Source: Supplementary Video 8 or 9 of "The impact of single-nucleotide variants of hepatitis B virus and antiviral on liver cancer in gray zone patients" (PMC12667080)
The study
The authors follow chronic hepatitis B patients for liver cancer, and test in cultured human liver cancer cells (Huh7) what HBV, wild-type or with single-nucleotide changes in its pre-S/S region, does to mitochondria and metabolism.

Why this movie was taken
It is one of nine live-cell movies comparing an empty vector, wild-type HBV, a pre-S2 mutant and single-nucleotide variants. Here Huh7 cells were most likely transfected with the genotype B HBV clone D347 carrying variant T216C (Video 8) or A273G (Video 9). Red is MitoTracker Red, labelling mitochondria; nothing else is labelled. Single panel, live-cell confocal time-lapse. The printed clock runs from 0 to 951 sec; the legend for Video 1 instead gives 50 frames at 2-min steps, so the interval is uncertain. Scale bar 10 µm.

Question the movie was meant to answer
What shape are the mitochondria in these cells, and how do they move or change over time?

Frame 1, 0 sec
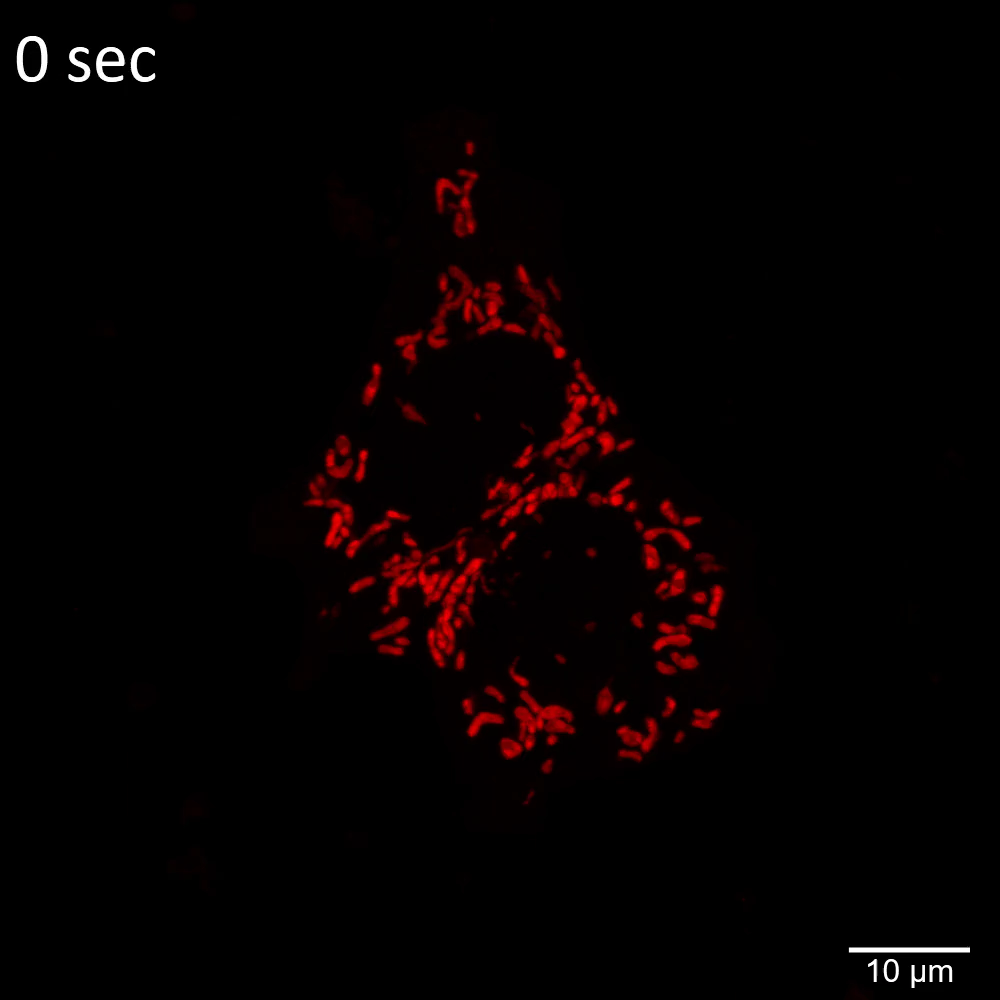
The mitochondria of these Huh7 liver cancer cells are separate short rods rather than a joined network. Most are about 1-4 µm long, some bent into hooks or near-rings, with only a few thin threads between the nuclei. Mitochondrial shape normally reflects a balance: mitofusins and OPA1 fuse the membranes, Drp1 divides them, and motors carry the organelles along microtubules. Short, separate rods suggest this balance leans toward division, though one optical section can cut long tubules and make them look shorter.

Two rounded areas nearly empty of mitochondria are probably nuclei, belonging either to two touching cells or to one binucleate cell; no membrane marker decides this. Mitochondria crowd between them, and some line up toward a common point there, perhaps a microtubule-organizing centre. A small group occupies a tapering extension at one end.

MitoTracker Red usually enters mitochondria according to membrane potential, so bright, fairly even labelling suggests most were polarized when stained, without measuring respiration. In other work, HBV proteins have promoted Drp1-driven fission and mitophagy. The experiment asks whether a pre-S/S variant, probably T216C or A273G, alters mitochondrial shape and behaviour. This frame sets the starting state; attributing it to the variant needs the vector and wild-type movies.

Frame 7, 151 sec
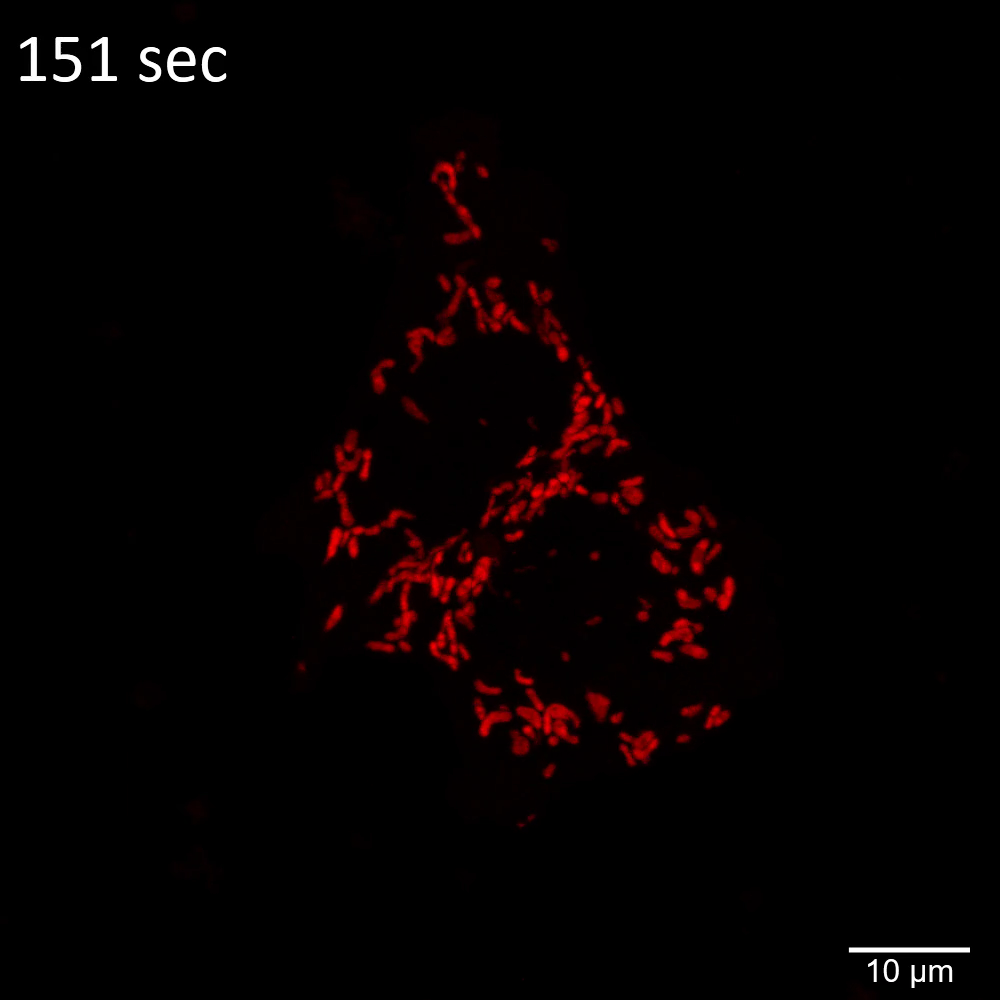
The mitochondria are being reshuffled locally while the cells keep their overall layout: short organelles still ring the two presumed nuclei and crowd between them. Most stay within a micron or two of where they began, bending and turning, as expected of organelles tethered to the cytoskeleton and moved only now and then.

A few travel farther. One rod near the cell margin, apparently the same one, sits 3-4 µm farther out and has turned; most of its shift came early, after which it nearly stalled. That stop-and-go pattern suggests motor transport along microtubules. Another mitochondrion briefly drew out a thin tail toward the possible organizing centre, then lost it, probably by a motor pulling on its membrane. In other cells kinesin KIF5B extends such tubules from mitochondria along microtubules, and they retract (PMC7478960).

In the tapering extension, the cluster now forms a hook with a beaded tail. Fusion or simple end-to-end contact could produce this. There is no wholesale fragmentation. The label is nearly as bright as at the start, but that says little about present potential: the common chloromethyl form of the dye binds proteins and stays after potential is lost (PMC11083894).

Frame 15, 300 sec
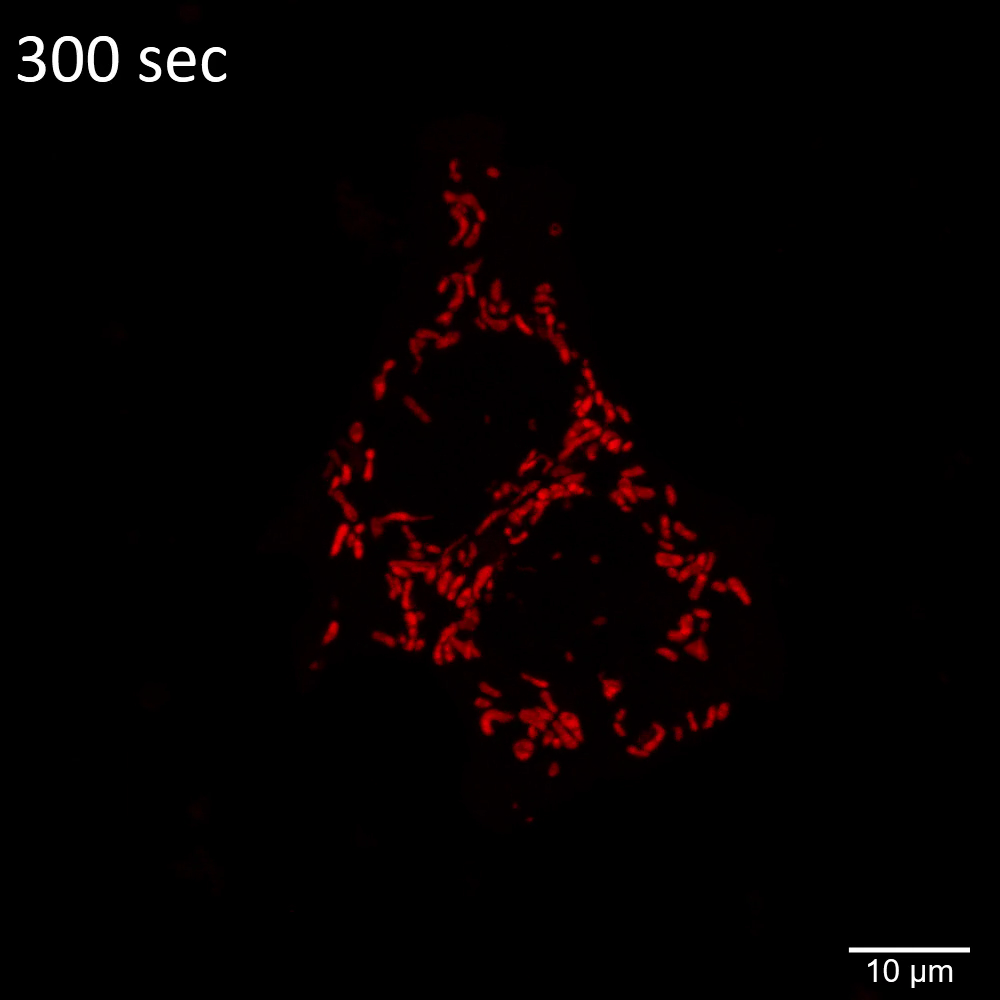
The mitochondria can stretch into thin threads and return to short rods within a minute or two. Beside the lower presumed nucleus, on its outer side, they reached across a gap as arched threads roughly 6 µm long by 200 sec. By 250 sec thicker, shorter pieces lined the same route, and now separate rods remain. Motors probably drew the membranes out along microtubules, after which they recoiled or divided. Pieces drifting through the optical section could look similar, and no Drp1 marker confirms fission.

In the tapering extension, the hook and beaded tail had folded into a compact loop by 200 sec, which then opened into short curved pieces. This weakens the idea of lasting fusion and favours contact or a brief connection. Along the edge of the upper nucleus, the mitochondrion that earlier drew out and lost a tail has straightened and sends out a fine tip again, so the pull on it is repeated. A separate thin strand between the nuclei, present since the start, points toward the possible organizing centre and now ends just short of a neighbouring rod.

Most others only jostle in place, so the population remains short-rodded though individual shapes are dynamic.

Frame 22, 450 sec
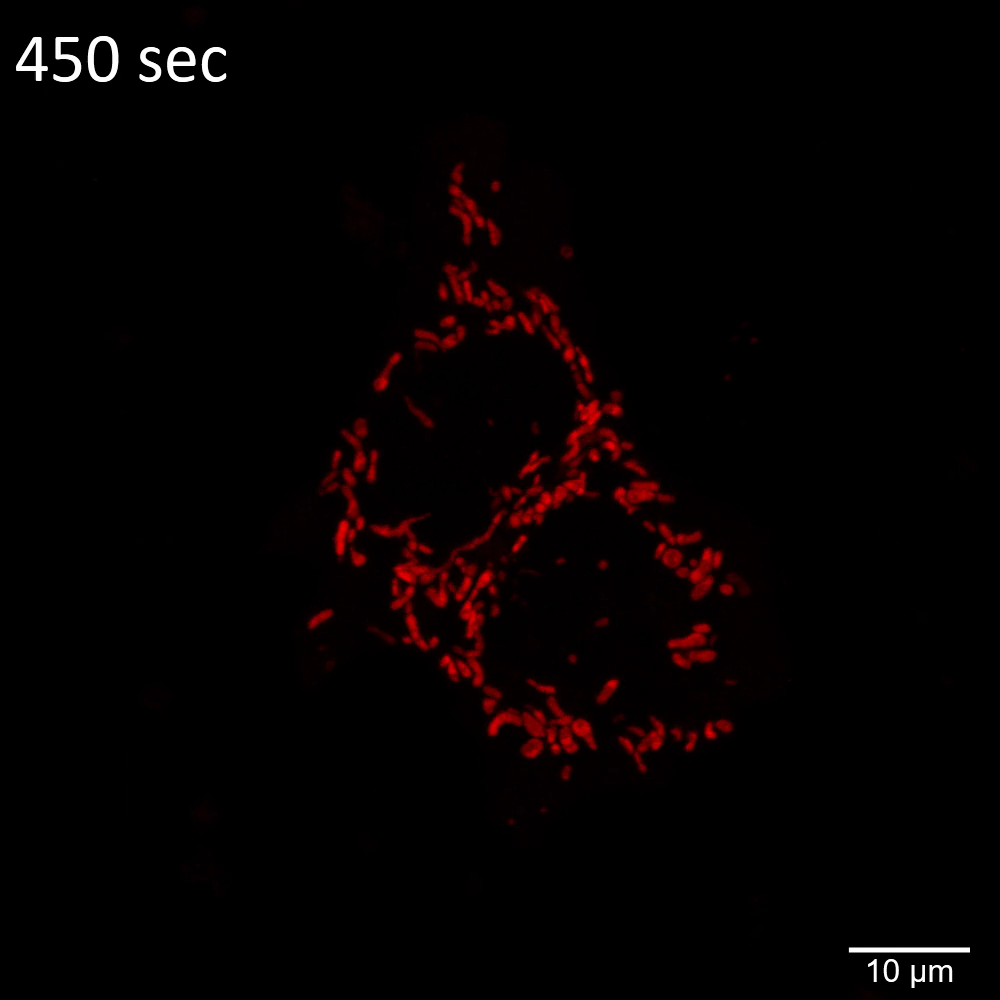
Mitochondria between the two presumed nuclei have joined, or lined up, into a longer thread. The thin strand already pointing toward the possible organizing centre and the rod just beyond its tip met by about 350 sec, and together they still form a nearly continuous, beaded line about 7 µm long. End-to-end contact or fusion therefore supplied much of the length, with motor pulling probably keeping it thin; without a matrix-mixing test these cannot be separated. It has outlasted the earlier arched threads' brief extension. The mitochondrion at the upper nucleus's edge remains separate and keeps its own fine tip.

A larger shift has begun along the inner flank of the lower nucleus: mitochondria from the crowd there have spread down into a gap that was sparsely filled at 300 sec, roughly doubling the area they cover, probably by transport.

On the lower nucleus's outer flank, a rod about 2.3 µm long shortened by 350 sec into a globe with a pale centre, and has stayed so. It may be curled or swollen. In uncoupler-treated cells, tubules shorten into ring-like spheroids without fission when they lose potential (PMC5762872), so a local loss of potential is possible but untested here.

In the tapering extension, the curved pieces closed into a loop again and then reopened into a beaded chain with a separate rod, strengthening the case for transient contacts. Most others remain short, without broad fragmentation.

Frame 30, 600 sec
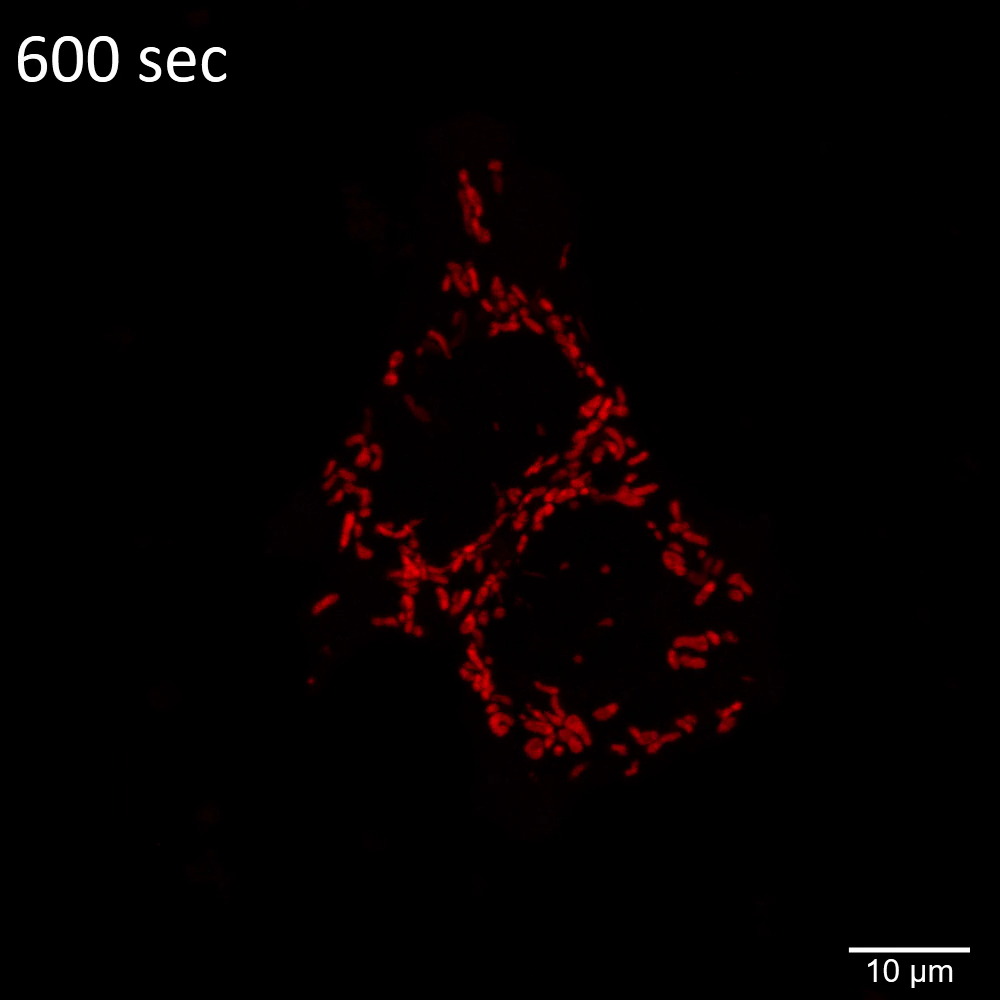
The mitochondria keep swapping between threads and short pieces, yet use the same routes. The long thread between the presumed nuclei was broken by 500 sec, had partly rejoined at 550 sec, and now runs almost unbroken over the same 7 µm as a line of thicker beads. Recoil, Drp1 division or separation of touching rods could explain the break; the quick rejoining favours pieces held along one track, probably a microtubule bundle. Nearby, the mitochondrion at the upper nucleus's edge lengthened its fine tip at 500 sec and then shortened it.

The spread of mitochondria along the lower nucleus's inner flank has gone on, and they now form a band reaching the lower cell edge. This is slower and more lasting than the thread changes, so it looks like a redistribution of the population.

Elsewhere, a mitochondrion over the top of the lower nucleus drew out a thin bridge toward the inter-nuclear cluster by 550 sec and still holds it, probably under motor tension. On that nucleus's outer flank, separate rods came together by 500 sec as a C-shaped group, through contact or fusion.

Near the lower cell edge, a hooked rod curled into a ring by 550 sec. This shows that rings can form here by bending, a different course from the rod on the outer flank, which shortened into a globe. Most mitochondria stay short.

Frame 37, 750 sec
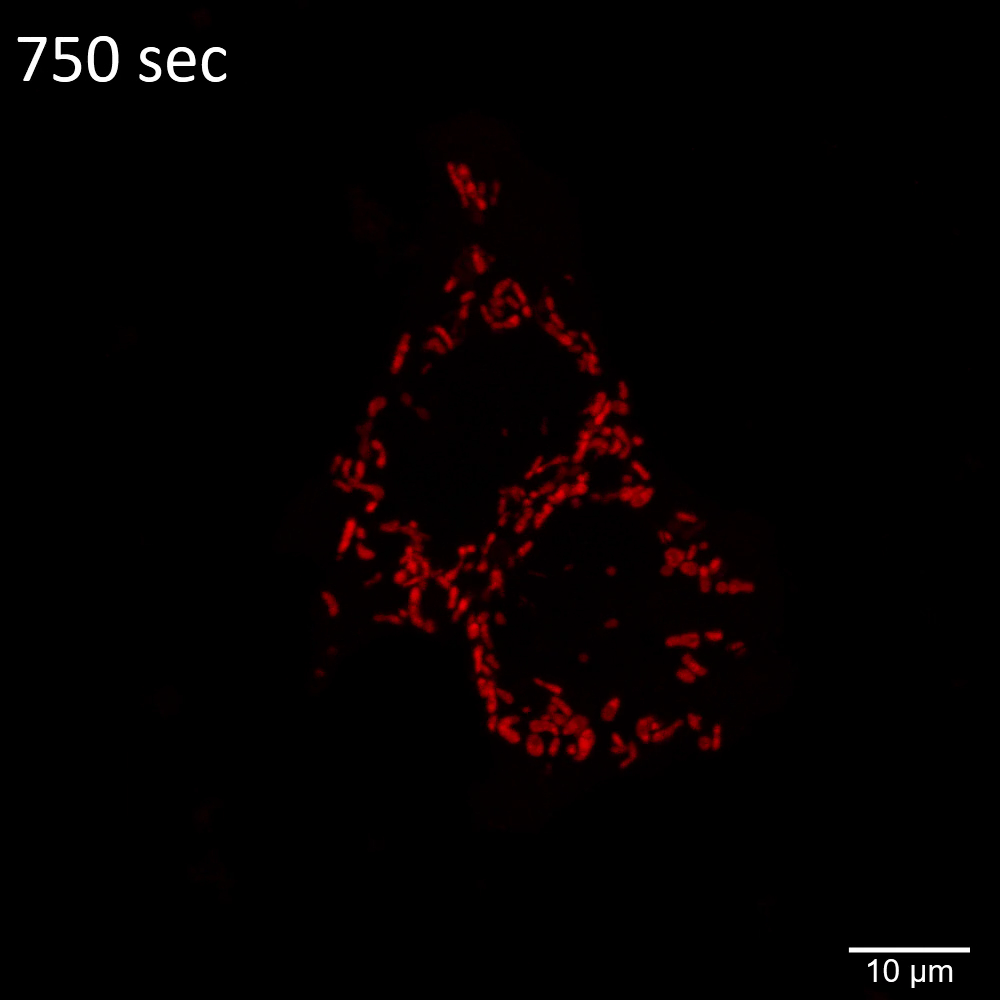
The mitochondria keep making and undoing their connections, and this stretch ends with more of them separated. The C-shaped group on the lower nucleus's outer flank came apart by about 650-700 sec into rods lying a micron or two apart, so contact or a brief connection explains it better than stable fusion. The bead chain between the nuclei has also broken into spaced short rods. The thin bridge over the lower nucleus has mostly faded while the mitochondrion at its outer end is now compact, as expected if pulling stopped and the membrane recoiled, though it may have left the optical section.

Near the lower cell edge, the ring held its shape to about 650 sec, then opened into a hook. This reversal strengthens bending over swelling for that ring; the pale-centred globe on the outer flank has not reopened. Another ring has formed farther along the lower edge, and rods above the upper nucleus have gathered into a loose wreath. The tapering extension's chain has become compact again.

The label has dimmed smoothly by about a fifth since the start, probably mostly bleaching, while the shapes keep changing both ways. This looks like ongoing remodelling around a short-rod state, not progressive collapse.

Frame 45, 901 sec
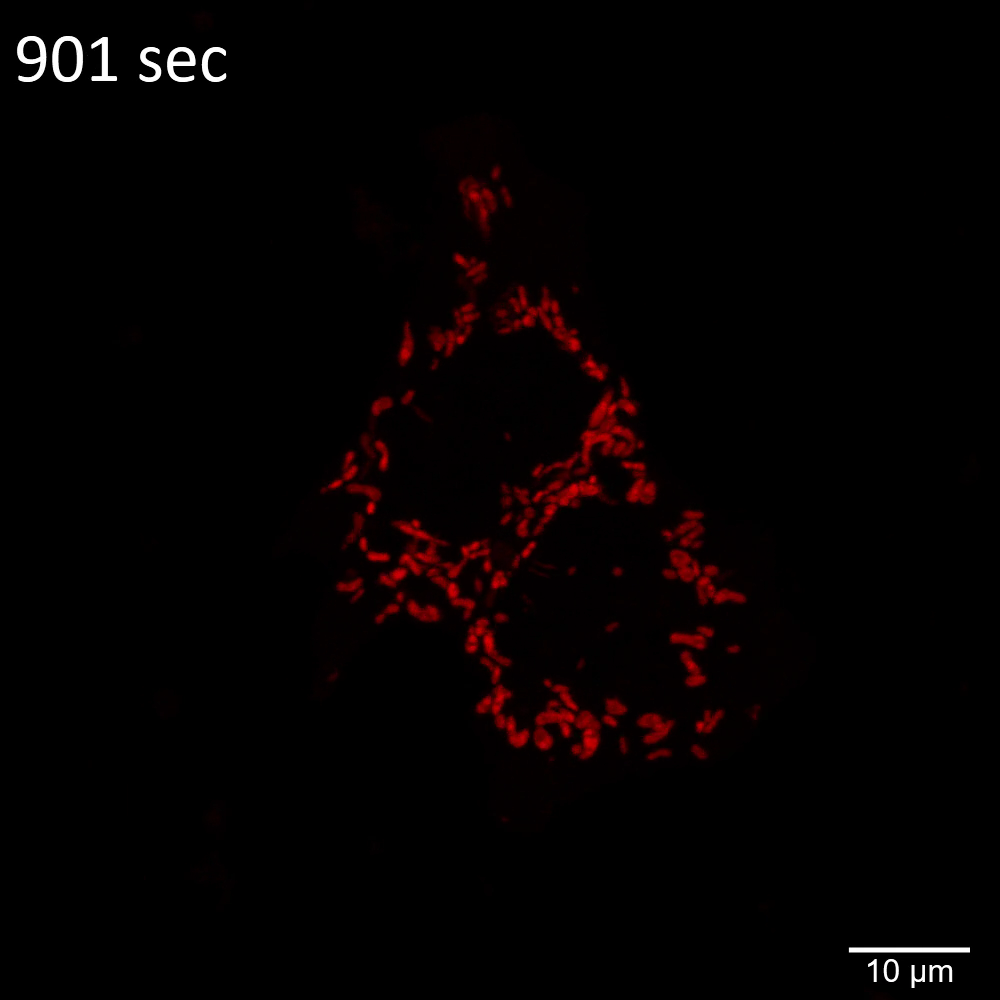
The mitochondria repeat the same cycle of stretching and shortening, and again most thin forms do not last. By 850 sec longer strands lay along the inter-nuclear cluster, and a winding thread ran from the tapering extension toward the upper nucleus. Now short rods, several side by side, lie at the junction between the nuclei and at the base of the extension, though a bent strand at the outer end of the inter-nuclear cluster persists. Recoil, division or separation of touching rods would all fit. The wreath above the upper nucleus has likewise given way to a cluster of short rods.

At the upper cell's outer margin, an isolated mitochondrion has moved about 2 µm inward to join other rods, probably carried along microtubules. Farther up that margin, a cluster of short rods has become a tapered strand pointing outward.

Ring forms vary in lifetime: the newer one on the lower edge has become compact, while the pale-centred globe on the lower nucleus's outer flank has persisted since it formed from a rod near 350 sec. Bending therefore need not explain every ring; local swelling or loss of potential remains possible there. The dye is still present across the population but continues to dim slowly, and it cannot tell whether the organelles remain polarized.

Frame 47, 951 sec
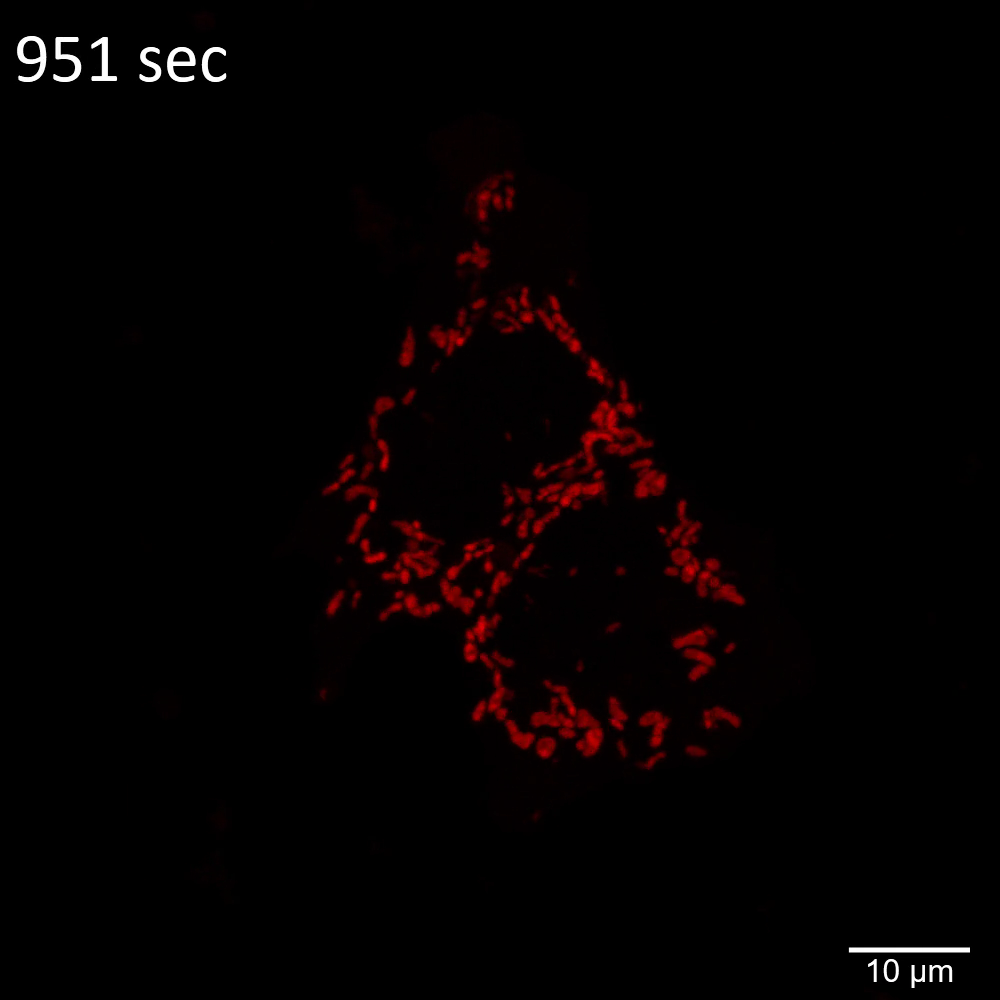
The mitochondria end the movie as they began, mostly short, separate rods, and the last 50 seconds bring only local reshaping. At the junction between the nuclear regions, a spindle-shaped mitochondrion has become compact rounded pieces, through recoil, division or tilting out of the section. Near the lower cell edge, two side-by-side rods have given way to one arched form, which could be contact or fusion. The rod at the upper cell's lower margin that had just moved inward has turned and gone nearly 2 µm back outward, probably by motor transport in both directions, while the tapered strand farther up that margin has barely changed.

The pale-centred globe on the lower nucleus's outer flank still persists, so local swelling or loss of potential there remains open.

Total MitoTracker signal has fallen smoothly by about 23% over the movie, probably mostly bleaching, with some mitochondria perhaps leaving the section. If this is the common chloromethyl form of the dye, it stays bound after potential is lost (PMC11083894), so neither its persistence nor its slow fading measures polarization. These cells therefore show a short-rod state maintained amid continual remodelling. Linking that to the HBV variant requires the control movies, and if the legend's 2-minute steps apply here, the changes were about 2.4-fold slower than the clock implies.

